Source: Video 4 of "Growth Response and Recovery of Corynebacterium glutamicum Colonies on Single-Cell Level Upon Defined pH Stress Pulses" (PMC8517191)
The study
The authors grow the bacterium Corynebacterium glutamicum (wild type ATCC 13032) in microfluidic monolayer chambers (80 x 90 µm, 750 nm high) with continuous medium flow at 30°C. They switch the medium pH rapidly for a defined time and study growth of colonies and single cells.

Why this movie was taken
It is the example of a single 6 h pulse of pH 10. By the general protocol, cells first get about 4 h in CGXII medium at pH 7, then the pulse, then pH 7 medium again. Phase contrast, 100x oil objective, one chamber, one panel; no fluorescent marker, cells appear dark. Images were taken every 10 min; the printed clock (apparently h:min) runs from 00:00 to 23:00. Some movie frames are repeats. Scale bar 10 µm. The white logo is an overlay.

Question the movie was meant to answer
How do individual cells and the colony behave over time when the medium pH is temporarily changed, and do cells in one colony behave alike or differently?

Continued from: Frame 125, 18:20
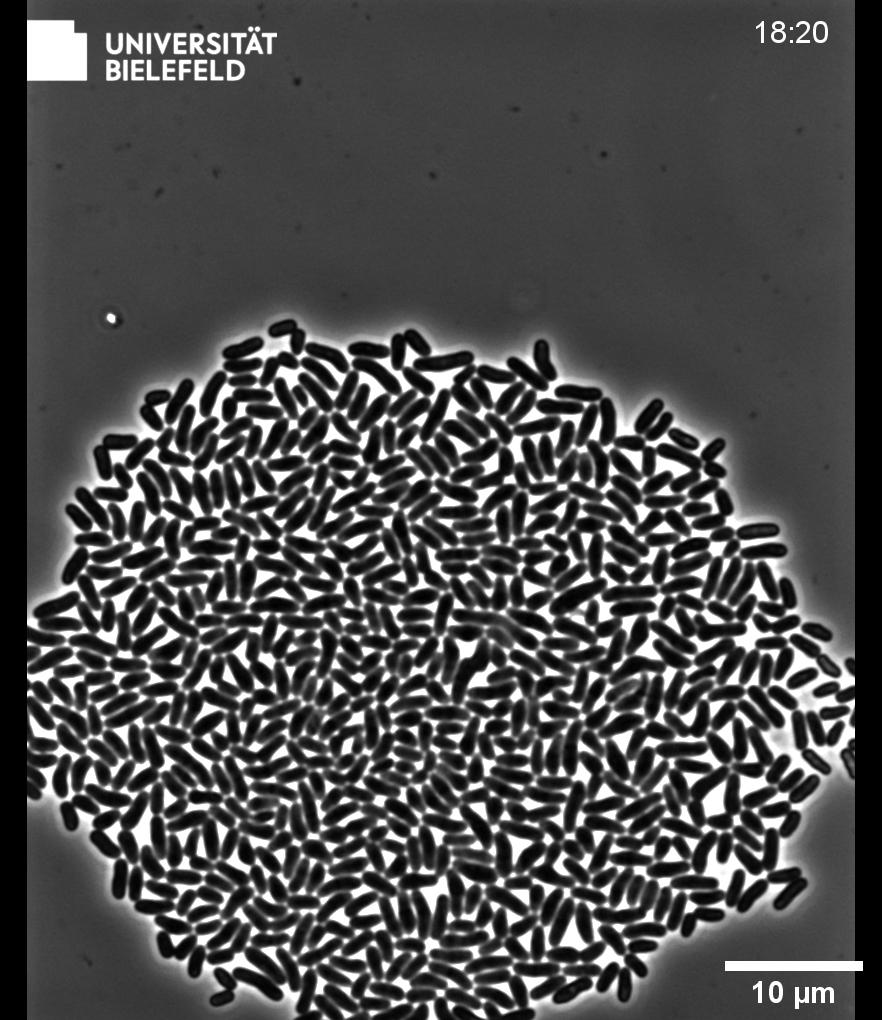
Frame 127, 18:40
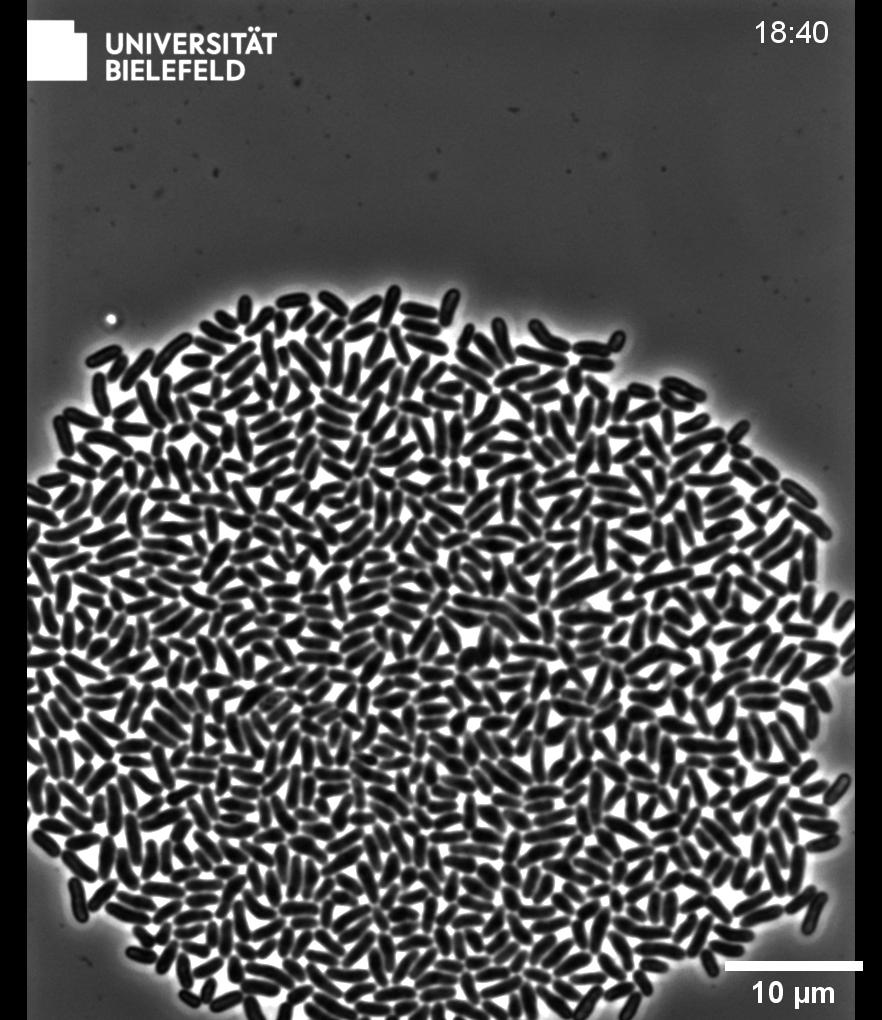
The surviving lineages keep growing exponentially, and the colony is now dominated by them. The upper rim advances about 2-2.5 µm in 20 min and the upper-left rim somewhat more, roughly compatible with the earlier 70-80 min doubling time, though the truncated view prevents a precise rate.

Pressure from growing cells removes the loose tip: its pale cells slide outward at 18:30 and are largely out of view by 18:40, with mostly dark rods in their place. Non-growers therefore vanish here by displacement, not by visible lysis or recovery. A remaining pale rod just below moves about 2.5 µm and rotates without obvious lengthening.

The spindle-shaped cell regrows to just over 5 µm since its apparent division at 18:00, so its wall synthesis is active, and it again gets long before septating. The curved rod nearby stays continuous at about 7 µm. The bulged central cell now looks like two or more smaller bodies, suggesting division or overlap rather than persistent wall deformation. Blurred rods beside it have darkened, supporting tilting over cytoplasmic loss.

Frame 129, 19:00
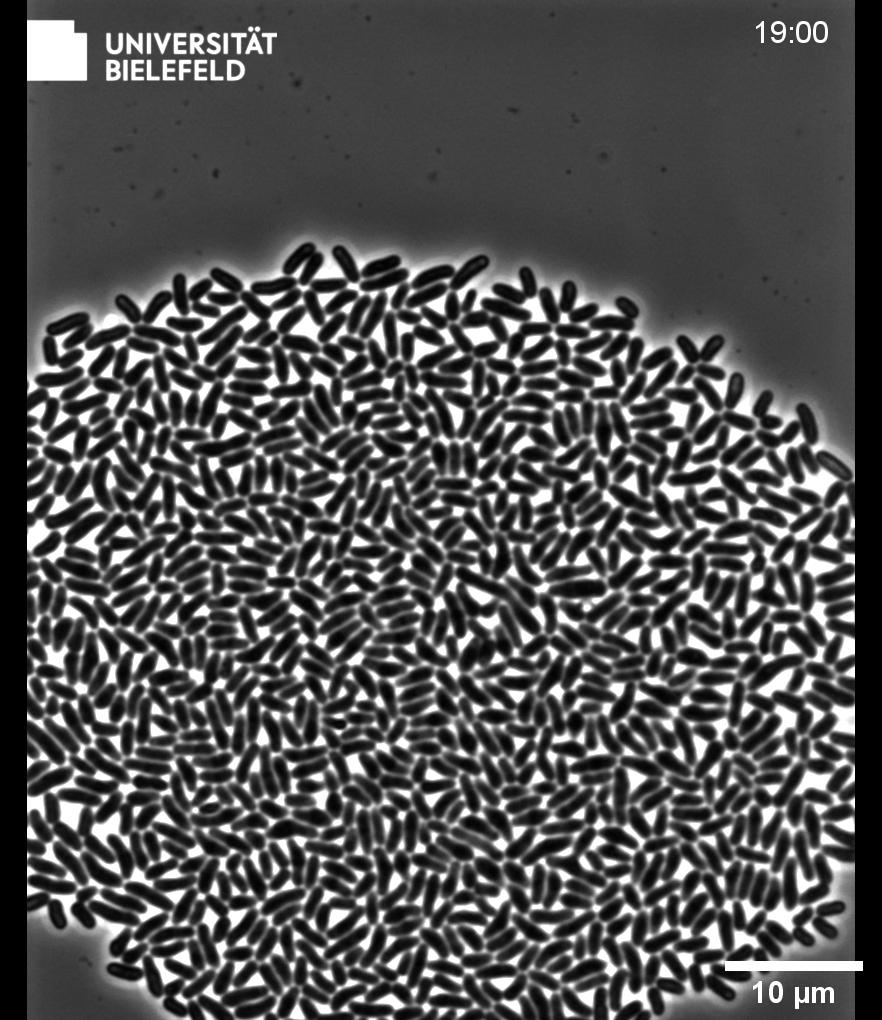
The surviving lineages keep expanding the colony with no sign of nutrient or space limitation. The upper rim advances about 3 µm in 20 min, nearly evenly across the interval. The rim is somewhat faster than before, as expected when every cell in a larger colony contributes outward displacement. This is broadly compatible with the earlier 70-80 min doubling time, but the lower edges move less and much of the colony is now cut off.

The spindle-shaped cell no longer appears as a single rod of about 5 µm. A thick cell of roughly 4 µm remains in its place from 18:50, with a shorter rod meeting its end at an angle. That fits a second uneven septation, in which the thick cell keeps most of the length, though crowding or tilting could mimic it. The curved rod beside it reaches about 7.5 µm, still without a visible septum.

Pale cells at the upper-right rim still do not visibly lengthen. One of about 3 µm rides outward about 3 µm, so its neighbours' growth moves it. Other cells surround a stationary bright speck by the upper-left rim without displacing it; it is probably stuck to the chamber.

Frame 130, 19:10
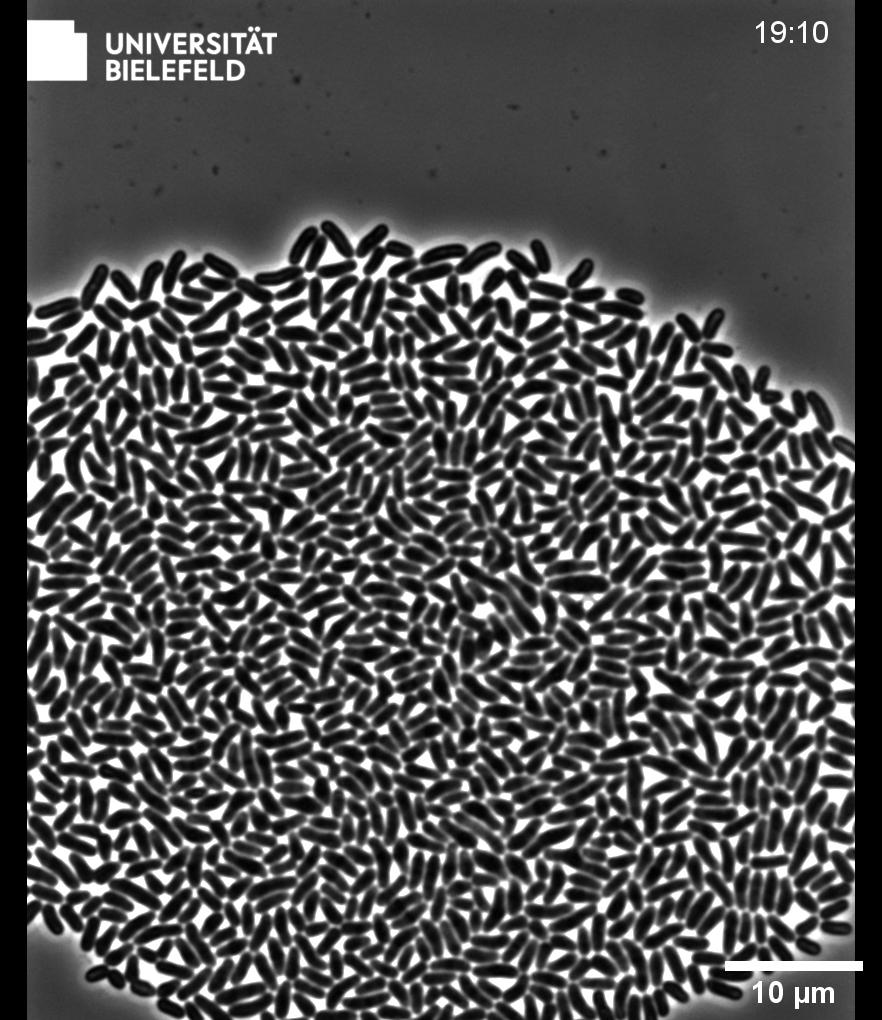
The surviving lineages sustain rapid expansion, with new cell material pushing outward in several directions at once. In 10 min the upper rim advances about 1.6 µm, while a curved rod nearer the left side is carried roughly 2.4 µm outward. The lower-left rim also appears to advance about 2 µm, so the lower side is not uniformly slower as noted at 19:00. Growth remains broadly compatible with the recovered rate; one interval in a cropped view cannot show acceleration.

Expansion also reorients rods: at the upper-left rim, one that lay along the edge apparently swings to point outward, probably levered by neighbours. The bright speck beside it is no longer distinct, probably because the advancing cells surround it.

Size recovery stays uneven. An undivided rod of just over 4 µm persists on the left, and the thick 4.3 µm cell barely changes. Central cells look irregular beside a wider gap; compression or tilting is likelier than lysis, but neither is established. Pale cells at the upper right ride outward 1–1.5 µm without visible lengthening.

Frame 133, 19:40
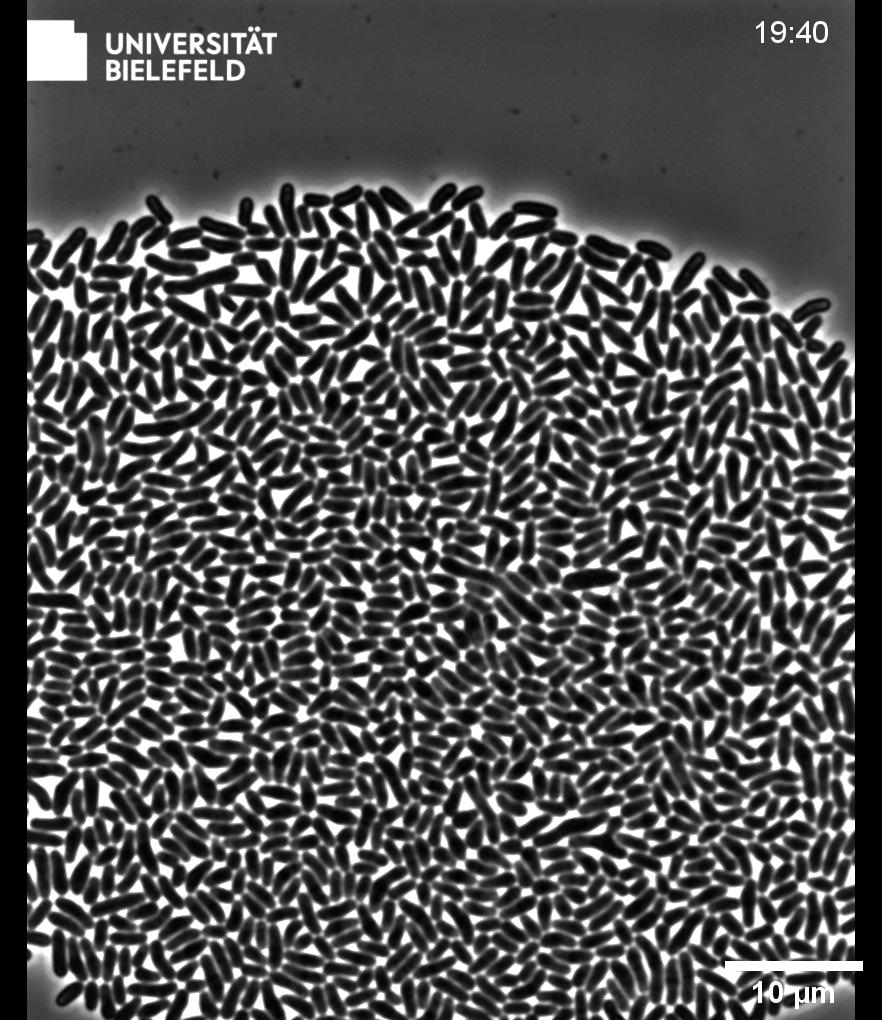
The surviving lineages keep growing, and their expansion is evening out the colony's outline. In 30 min the crest advances about 3 µm while both upper flanks move about 5 µm. On average this is close to the 4-5 µm expected from the 70–80 min doubling time, so the slower crest probably reflects sliding and rearrangement, not slower growth there. Single rods squeezed out at the rim are overtaken as neighbours catch up.

Size control still differs between cells. The thick interior cell shortens from about 4.3 to 3.5 µm by 19:20, with a small cell apparently left at its end, and regrows to about 4 µm by 19:40. It therefore seems to be growing and dividing unevenly rather than stalled. The curved rod nearby is now a kinked filament of almost 9 µm with no visible septum. A kinked rod near the upper-left rim lengthens from about 4 to 5 µm, unless it is two daughters still aligned.

The central gap closes without leaving ghosts, which favours compression or tilting over lysis. A paler cell at the upper-right rim is still carried outward.

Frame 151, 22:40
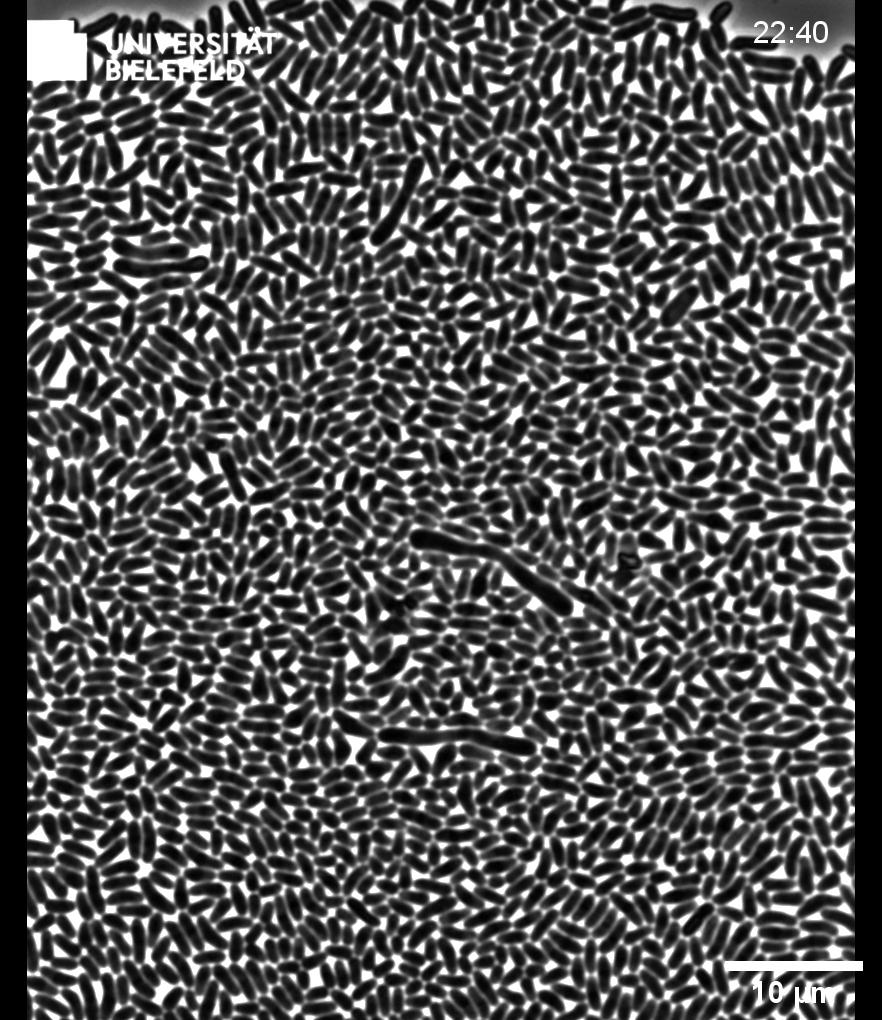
The colony's expansion slows, most clearly inside. At a constant doubling time the crest should pass 5 µm per 30 min; instead it advances about 3.5 µm until 20:40, then about 2 µm, before leaving the view by 22:20. The upper-right rim moves about 2-2.5 µm per 30 min until 22:10, then about 1 µm. Areal expansion falls from about 0.5 per hour at 18:00 to 0.2 or less after 21:00. A thick cell between centre and upper rim shifts under 1 µm from 21:10 to 22:40, while the upper-right rim moves out 5-6 µm. Central cells also become short, about 1.7 µm against 2.1 µm nearer the rim. Nutrients or oxygen probably no longer reach the centre fast enough, though pressure from crowding, perhaps against the chamber walls, could contribute.

Size control fails in a few cells. The kinked central filament lengthens from about 9 to 13 µm, and another from about 6.5 µm at 20:20 to 11.5 µm; shorter ones lie nearer the rim. Their walls extend without visible septation, possibly as late damage from the pulse, although aligned daughters cannot be excluded.

The thick, uneven divider sheds a small body at 20:10, becomes irregular, and between 21:20 and 21:30 collapses to a pale, dark-outlined remnant. It has probably lysed.

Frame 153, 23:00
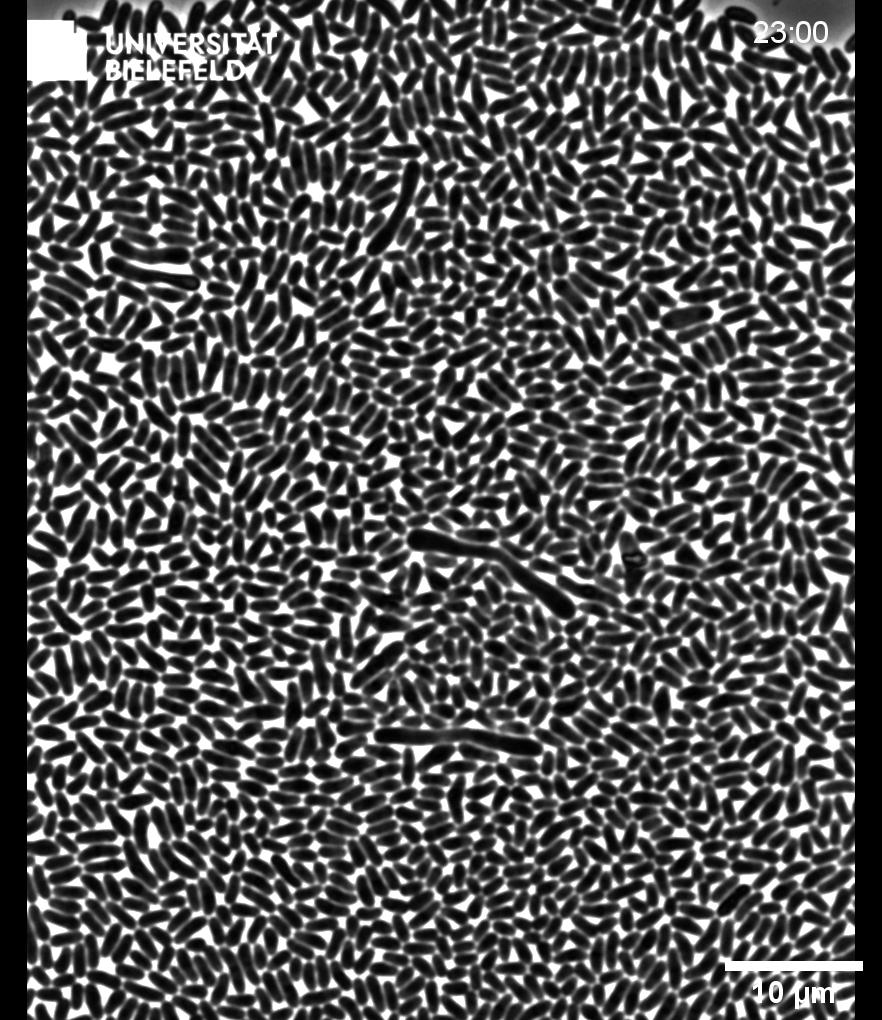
The survivors' descendants keep growing as the movie ends, but expansion is slow and uneven. The crest is out of view; the upper-right rim advances only about 0.5 µm in 20 min. Inside it, a pair of long rods at the upper left turns and shifts about 1 µm inward, while a thick, greyish cell at the upper right turns and also moves inward without lengthening. The central filament stays put, so this is not drift; probably the outer belt presses inward as well as outward, perhaps because the colony meets the chamber walls.

Wall synthesis and septation remain uncoupled in a few cells. The lower central filament lengthens from about 11.5 to 12 µm without visible division, while the kinked one stays near 13 µm. The centre is therefore not fully starved, though crowding or scarcer nutrients may still slow it. The pale, dark-outlined body neither grows nor recovers.

The colony thus survives the pulse through cells with different fates: a minority of the arrested cells found the regrowth, many never visibly resume growth, and a few descendants form filaments.

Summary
*Corynebacterium glutamicum* grows only while it can keep its cytoplasm near neutral and build wall at its poles. At pH 7 the colony grew exponentially, from about nine cells at 00:00 to about 85 by 04:00, doubling every 75–80 min. Growth then stopped throughout the colony within one sampling interval, matching the scheduled pulse. Disturbed cytoplasmic pH is a probable cause but was not measured; loss of proton motive force is less likely, since it is reported to hold from pH 4.5 to 11 (PMC2807442).

Arrest lasted until 10:00. About a third of rim cells turned pale, most inner cells stayed dark. At 10:00–10:10 cells filled out slightly, probably as pH 7 returned. Within an hour four inner cells were lengthening, one to about 7 µm, while most others stayed unchanged. By 16:50 the doubling time was back near 80 min. Pale cells were shed or carried outward. Expansion slowed from about 20:00, probably from crowding or limited supply to the centre. By 23:00 descendants filled the view, with a few filaments among them.

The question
The colony behaves as one during the pulse, but its cells diverge in fate. All visible growth stops by 04:10. After the pulse, fewer than ten of 84 cells followed to 11:50 gain more than a fifth in area; later restarts were not counted. Projecting the 17:20 colony back at its measured rate gives founders equal to roughly one cell in seven, or more if some restarted late. Pale cells stay without growing, a few descendants become filaments, and one thick, unevenly dividing cell probably lyses at 21:30.

The movie answers the question partly. Arrest, early restart by a few cells and heterogeneity are clear. Complete lineages and viability are not. The condition is also uncertain: the same recording is posted as Video S2 (6 h, pH 5) and Video S4 (6 h, pH 10). The changes in phase contrast when the medium switches, and the growth soon after it, resemble the 2 h pH 5 example more than the 2 h pH 10 one, but this does not settle it. There is no unpulsed control.

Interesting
1. The kinked filament can be traced, tentatively, to a curved rod of about 4.4 µm at 16:50; it reaches about 9 µm by 19:40 and 13 µm by 22:40 without visible septation, lengthening more slowly than its neighbours multiply. No filament this long was seen in the late frames of the two 2 h examples, which suggests, weakly, a link to the longer stress. Heritable damage, mutation or a stress response could block septation. Lineage tracing, membrane and DNA stains, and an unpulsed control would test this.

2. Central cells become shorter than cells nearer the rim (about 1.7 against 2.1 µm at 22:40) while the centre hardly expands. Cells of about 1.8–1.9 µm also fill the dense colonies after 2 h pulses, so density, not the pulse, is the likelier cause. Scarce nutrients or oxygen, or pressure, could do it. Varying flow, oxygen and chamber height could separate these.

3. The colony gains almost no area by 12:00 and only a third by 14:00, yet nearly doubles in 80 min by 16:50. The tracked cells show why: a few restarted within an hour, rather than most after a long lag. What set those few apart before 10:00 is open. Four lie inside, but so do many non-growers. A cytoplasmic pH reporter with a viability dye, read before and during the pulse, would test whether they kept their pH better.

